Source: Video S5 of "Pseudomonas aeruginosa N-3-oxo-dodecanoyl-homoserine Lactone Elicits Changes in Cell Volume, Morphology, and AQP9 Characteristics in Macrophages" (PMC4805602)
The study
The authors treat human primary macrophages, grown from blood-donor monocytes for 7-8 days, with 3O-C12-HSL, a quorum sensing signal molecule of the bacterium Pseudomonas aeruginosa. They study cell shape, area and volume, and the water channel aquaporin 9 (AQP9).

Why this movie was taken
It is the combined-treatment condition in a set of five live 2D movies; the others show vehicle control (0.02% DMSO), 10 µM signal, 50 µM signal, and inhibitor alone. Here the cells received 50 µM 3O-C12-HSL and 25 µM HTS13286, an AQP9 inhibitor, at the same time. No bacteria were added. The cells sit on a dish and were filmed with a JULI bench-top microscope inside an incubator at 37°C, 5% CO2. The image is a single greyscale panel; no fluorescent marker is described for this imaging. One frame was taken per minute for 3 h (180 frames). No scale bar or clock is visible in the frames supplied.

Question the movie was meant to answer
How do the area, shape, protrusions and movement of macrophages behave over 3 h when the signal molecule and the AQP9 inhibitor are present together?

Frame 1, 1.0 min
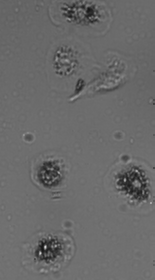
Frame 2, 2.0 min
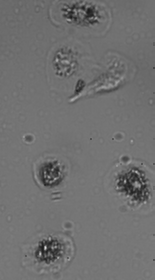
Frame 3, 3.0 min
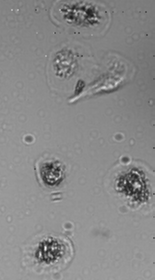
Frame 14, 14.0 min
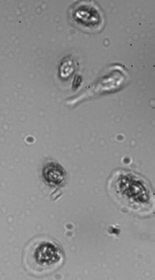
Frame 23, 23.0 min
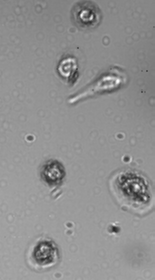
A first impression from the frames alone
Near-synchronous collapse of thin skirts, then spontaneous respreading with no visible intervention. Frames: skirts withdraw from 2-3 min, fastest at about 4-8 min. Most cells are compact by about 33 min. Thin fringes return from about 36-43 min and clear respreading begins around 71-90 min. The background says only that both compounds were given and does not predict a two-phase response. From the earlier summary: the inhibitor-alone movie also lost skirts early, the vehicle movie mostly kept them, and signal alone was mixed. Inference: the collapse may come mainly from HTS13286 (AQP9 block or an off-target contractile effect). Recovery would then be adaptation, loss of compound, or spreading that does not need AQP9. An endpoint measurement at 3 h would miss the collapse altogether.

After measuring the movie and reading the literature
Immune cells shrink after dosing, then slowly spread
Three of the four macrophages that could be outlined separately pulled in their edges by 22-50% within 40 minutes and then spread again, but the paper already plots such a dip and rebound, also in most of its untreated-control donors, and this dish was visibly moved and refocused mid-movie.

What caused the shrinking cannot be tested here: nothing was filmed before dosing, there is one field per condition, the matched 0.27% DMSO control is not shown, and this movie's donor is not named.

What is seen: of six macrophages, four can be outlined separately and three of those shrink clearly, to 50% (top, frame 37), 78% (left-middle, frame 19) and 55% (bottom, frame 43) of their starting footprint; the fourth dips only to 91%. Changing the threshold gives 50-62, 71-78, 50-56 and 85-93%. The half-drop comes at about frame 5 in one cell, 11-14 and 16-17 in two (6 for the latter at the strictest threshold) and 25-40 in the last, so the collapse is staggered. Two cells exceed their starting size by frame 113; the top and bottom cells, both partly cut by the frame, end at 77-88%. The remaining two cells were judged by eye.

The movie was also disturbed. At frame 44 the field jumps 12 pixels, the light dips and a drifting focus is reset. The cells were already compact, so this did not make the dip, but recovery followed an intervention.

The paper already reports the pattern. It says all groups including control first shrank and later grew, and Figure 1B plots it: control and inhibitor alone nearly coincide, while the combination goes to about 79% and returns to about 99% at 180 min. By donor, control dips at least 10% in 6 of 8. That meets the first reader's refuting condition and speaks against the inhibitor as main cause.

Several results go against a purely generic dip. Controls of donors VII and VIII, two of the four given the combination, do not dip, while the combination falls to about 70%. Inhibitor alone dips in 4 of 4 donors, deeper than control in 2 of 4. Signal alone at 50 uM does not dip on average. The vehicle movie keeps most of its skirts, and control volume falls only about 2%. The combination is deeper than control in 3 of 4 donors and lower at 180 min in 3 of 4; donor V goes the other way.

My best account, at about 60%, is a start-of-recording retraction common to most donors, with the combination adding depth and delaying respreading. Handling as the trigger and AQP9 as the mechanism are inference. The nearest outside paper opened shows HTS13286 blocking water-driven macrophage protrusions. What is left as new is single-cell staggering in one disturbed field, which supports no wider claim.

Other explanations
1) HTS13286 by itself causes the collapse (the first reader's reading): about 10%. For: inhibitor alone dips in 4 of 4 donors (about 81, 83, 92, 84%) and deeper than its control in 2 of 4 (VII, VIII); slight significant rounding at 15 min. Against: shallower than its control in V and VI, and the mean curves coincide.
2) The combination is the main cause, with no generic dip needed: about 20%. For: donors VII and VIII; depth and persistence in this movie. Against: donors V and VI, where control dips as much or more.
3) Vehicle load (0.27% against 0.02% DMSO; 0.27% 'not shown'): about 5%. Against: inhibitor alone, with nearly that load, matches control on average.
4) Focus drift hides faint skirts: about 5% as main cause; focus drifted over frames 1-43, but cells A and F stayed at about half size after refocus.
5) The frame 43/44 disturbance triggers respreading (a question about recovery only): about 10%. It comes about 25 min before cell D passes 90%; most controls respread without a reported disturbance.
6) Adaptation or compound loss drives recovery (recovery only): about 15%, untested.

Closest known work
PMC4805602 (source, opened): same experiment, dip and slow return already plotted; left over are the single-cell timing in one field and the frame 43/44 jump.
PMC3616121 (opened at passages): 25 uM HTS13286 blocks water-driven bleb-like protrusions in human macrophages and AQP9-expressing HEK cells; same compound and dose, different readout, no hours-long area recovery in the passages read. Nearest paper outside the source.
PMC12191162 (opened at passages): HTS13286 at 10 uM in human leukocytes, migration and phagocytosis; no live area dip in those passages.
PMC4342038 (opened at passages): AQP1 loss raises lamellipodia and motility in resting mouse macrophages; different channel, opposite direction.
PMC10165398 (abstract only): partial loss of adhesion triggers actomyosin-dependent rounding; possible mechanism, untested here.
PMC4558532 (abstract only): AQP9 redistribution in infected macrophages.

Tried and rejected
Whole-field masks in all five movies: indicative only, unreliable in vehicle, inhibitor-alone and 10 uM movies. Per-cell masks repeated at four thresholds: dip sizes stable, but A unusable at the loosest, F's half-drop moves to 6 at the strictest, and E's late values are unstable. Separate masks of the middle pair failed. Frame 44 jump as source of the dip: rejected, since cells were compact before it and whole-field area is continuous. Repeated frames: none. Dark crystal-like objects (main; one rod in inhibitor alone) raised compound precipitation; not testable. Searches for a published generic macrophage retraction with recovery gave no direct match, so that account rests on the source paper's controls.

